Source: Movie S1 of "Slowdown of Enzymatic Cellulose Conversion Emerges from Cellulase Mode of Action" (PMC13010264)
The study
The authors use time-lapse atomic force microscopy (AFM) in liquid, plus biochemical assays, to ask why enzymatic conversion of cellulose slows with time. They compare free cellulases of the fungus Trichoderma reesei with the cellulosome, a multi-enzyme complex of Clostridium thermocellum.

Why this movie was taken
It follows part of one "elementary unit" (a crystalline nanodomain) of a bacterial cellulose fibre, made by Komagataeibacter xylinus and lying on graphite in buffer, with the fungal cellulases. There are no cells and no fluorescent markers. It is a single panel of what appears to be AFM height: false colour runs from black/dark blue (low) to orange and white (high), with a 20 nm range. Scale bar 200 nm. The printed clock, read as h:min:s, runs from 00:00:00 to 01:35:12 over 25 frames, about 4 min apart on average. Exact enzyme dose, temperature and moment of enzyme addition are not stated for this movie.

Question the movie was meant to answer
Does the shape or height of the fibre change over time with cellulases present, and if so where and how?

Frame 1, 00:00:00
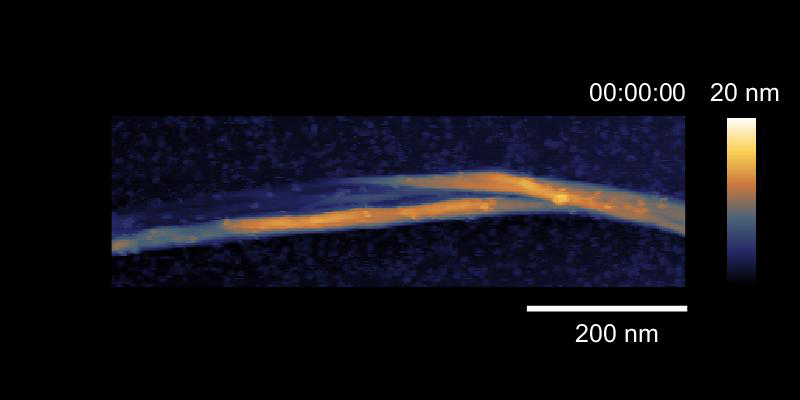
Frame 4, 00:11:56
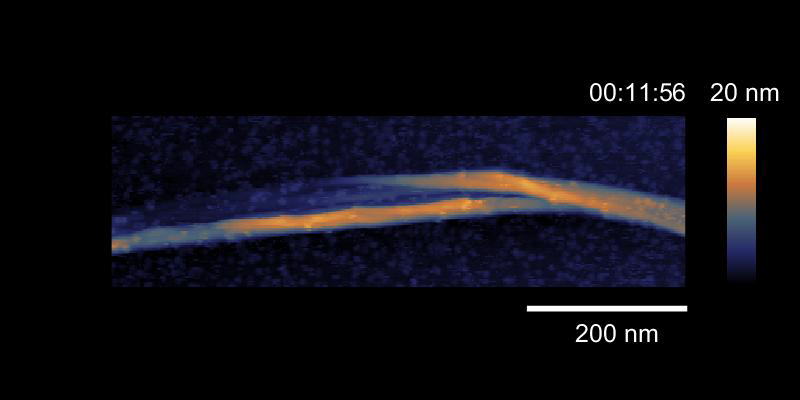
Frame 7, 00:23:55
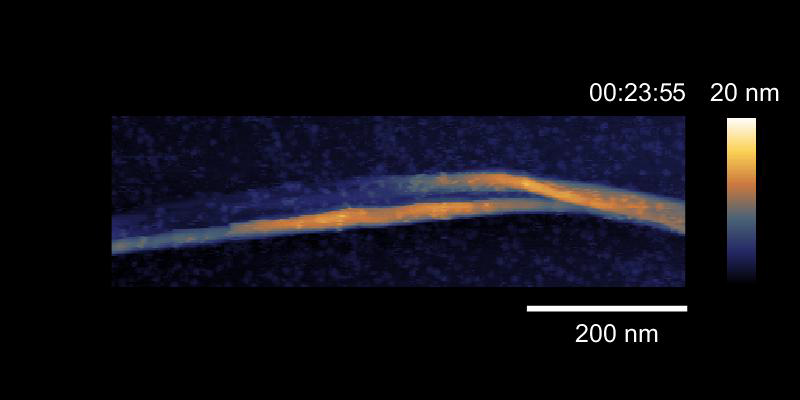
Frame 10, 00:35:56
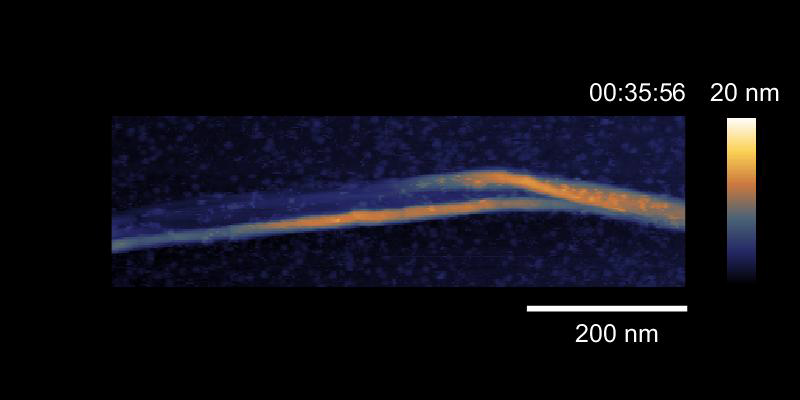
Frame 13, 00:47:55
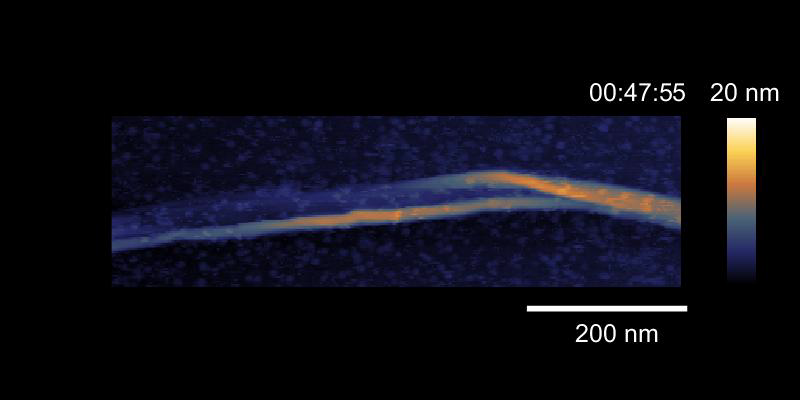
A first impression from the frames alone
One fixed site seems to set the limit of arm loss three times over. The lower strand steps down at the base of its arm at time zero. At 51:50 a small step or mark sits near this place, and by 55:49 the arm has collapsed outward from it in one scan. About half an hour later the remaining basal layer vanishes and its new end also lies near there, within roughly 20-30 nm by eye. Two losses of different layers stopping at nearly the same position suggest a built-in discontinuity, such as a dislocation, a cluster of chain ends or an endoglucanase-cut site, rather than random stripping. Enzymes could run outward from such a site, or a weakened piece could come off at it. The tall ridge behind it retreats independently, so the site limits mainly the thin layers.

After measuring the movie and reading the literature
One cellulose arm breaks at an old step
In one fibre being digested by fungal enzymes, a thin arm lost about half its height between two scans four minutes apart, up to the place where the fibre had originally stepped in height, but the claimed third stop at that place lies about 10 nm further in and is faint.

What cannot be tested comes first: there is no enzyme-free or single-enzyme movie and no survey of fibres before digestion, so neither cause nor prediction is established. The claim of one site limiting three losses holds for two of three positions, in one fibre.

Cellulose fibres are bundles of fibrils that fungal enzymes strip from the surface. I converted colour to height and removed drift with particles fixed to the graphite. The lower strand's original step is centred at about 144-153 nm. Between 51:50 and 55:49 the arm outside it drops from 5.5 to 2.8 nm, while the strand just inside keeps 4.6 nm. The new limit is at 152-155 nm in three of three scans. The two sides had been level just before, so the loss stopped where an already erased step had been. The step's visible toe is about 14 nm further out, so the match rests on its mid-height.

The third claim came out against the finding. The last thin layer ends at 161-170 nm in three frames, beyond the drift error; it is barely higher than surrounding residue and its outer part faded gradually.

The full pattern repeats in none of four other movies. Movie S3 shows a collapse stopping near a broad initial step, but its later inner edge borders a gap, with material left outside it. I withdraw my earlier reading of it as a repeat.

Fig S14 pictures this fibre before and after the collapse, with stiffness maps. Soft patches lie over the arm up to about the step at the start, and at the new end at 56 and 64 min. However, no distinct patch stands out at the site at 24-40 min, and at 48 min the clear patch is further out. The later softness may only be a free end, since the paper reports soft ends.

My explanation is that fibrils end or overlap in a short region and the arm is lost up to there. That is inferred. A cut by enzymes, removal of a weakened arm by the tip, and chance remain open.

The nearest papers opened report internal fibril ends, ablation starting at defects and abrupt fibril loss by enzyme clusters at defects. What is left as new is one measured example of a loss stopping at the place of an earlier step. The source pictures the event but, in what I read, does not describe it. Its figure captions give a scale bar half the movie's, so absolute lengths carry that doubt.

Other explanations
The likelihoods overlap because some can act together.
(a) Enzyme cut or cluster at the site: 0.2. For: a mark at about 121 px in frame 14, one scan before; published clusters with abrupt fibril loss. Against: one frame only, and a graphite particle lies beside it in frames 14-18.
(b) Tip removes a weakened arm: 0.2. For: about 40% lost within one scan interval. Against: authors state, without showing, that the force without enzyme removes nothing; that does not test a part-digested arm.
(c) Chance agreement of unrelated ends: 0.2. For: the front also pauses at 184-190 px in frames 20-23 (rescaled heights), so this is not the only stop; n = 1.
(d) Drift or display fault: below 0.05 for the collapse, which precedes frame 18, survives correction and appears in Fig S14; larger for the third position, which relies partly on rescaled frames.

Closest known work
PMC8576811 (opened, keyword passages), nearest: T. reesei cellulases on bacterial cellulose; fibrils end internally or show dislocations, and ablation often starts at internal defects. Differs: volume loss there is called continuous.
PMC9442579 (opened, keyword passages): enzyme clusters at defects and fibril ends remove whole fibrils in abrupt steps. Differs: faster imaging.
PMC9968341 (not opened, title and opening only): break points in plant cellulose fibres.
Left as new: one measured example in which an abrupt loss stops at the place of an earlier, already erased height step.

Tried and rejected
My first version called S3 a repeat of the whole staircase; this is withdrawn. In S3 the inner edge at 124-137 nm bounds a local gap: about 2.3-3.5 nm of material remains outside it to the last frame, so nothing ended outward there. S3 was also aligned on the fibre itself, and its initial step spreads over roughly 55-100 nm. I also wrote that no modulus map existed; Fig S14 has them.
Whole-fibre outline alignment failed (up to ±15 px). Step fits in frames 9 and 11 (111-115 px), 10 (123 px) and 12-14, 20-25 scatter or are unconstrained. The sideways offset reverses in frames 16-17 and is corrupted in 19-20. The upper strand loses ground gradually and is no proper control.

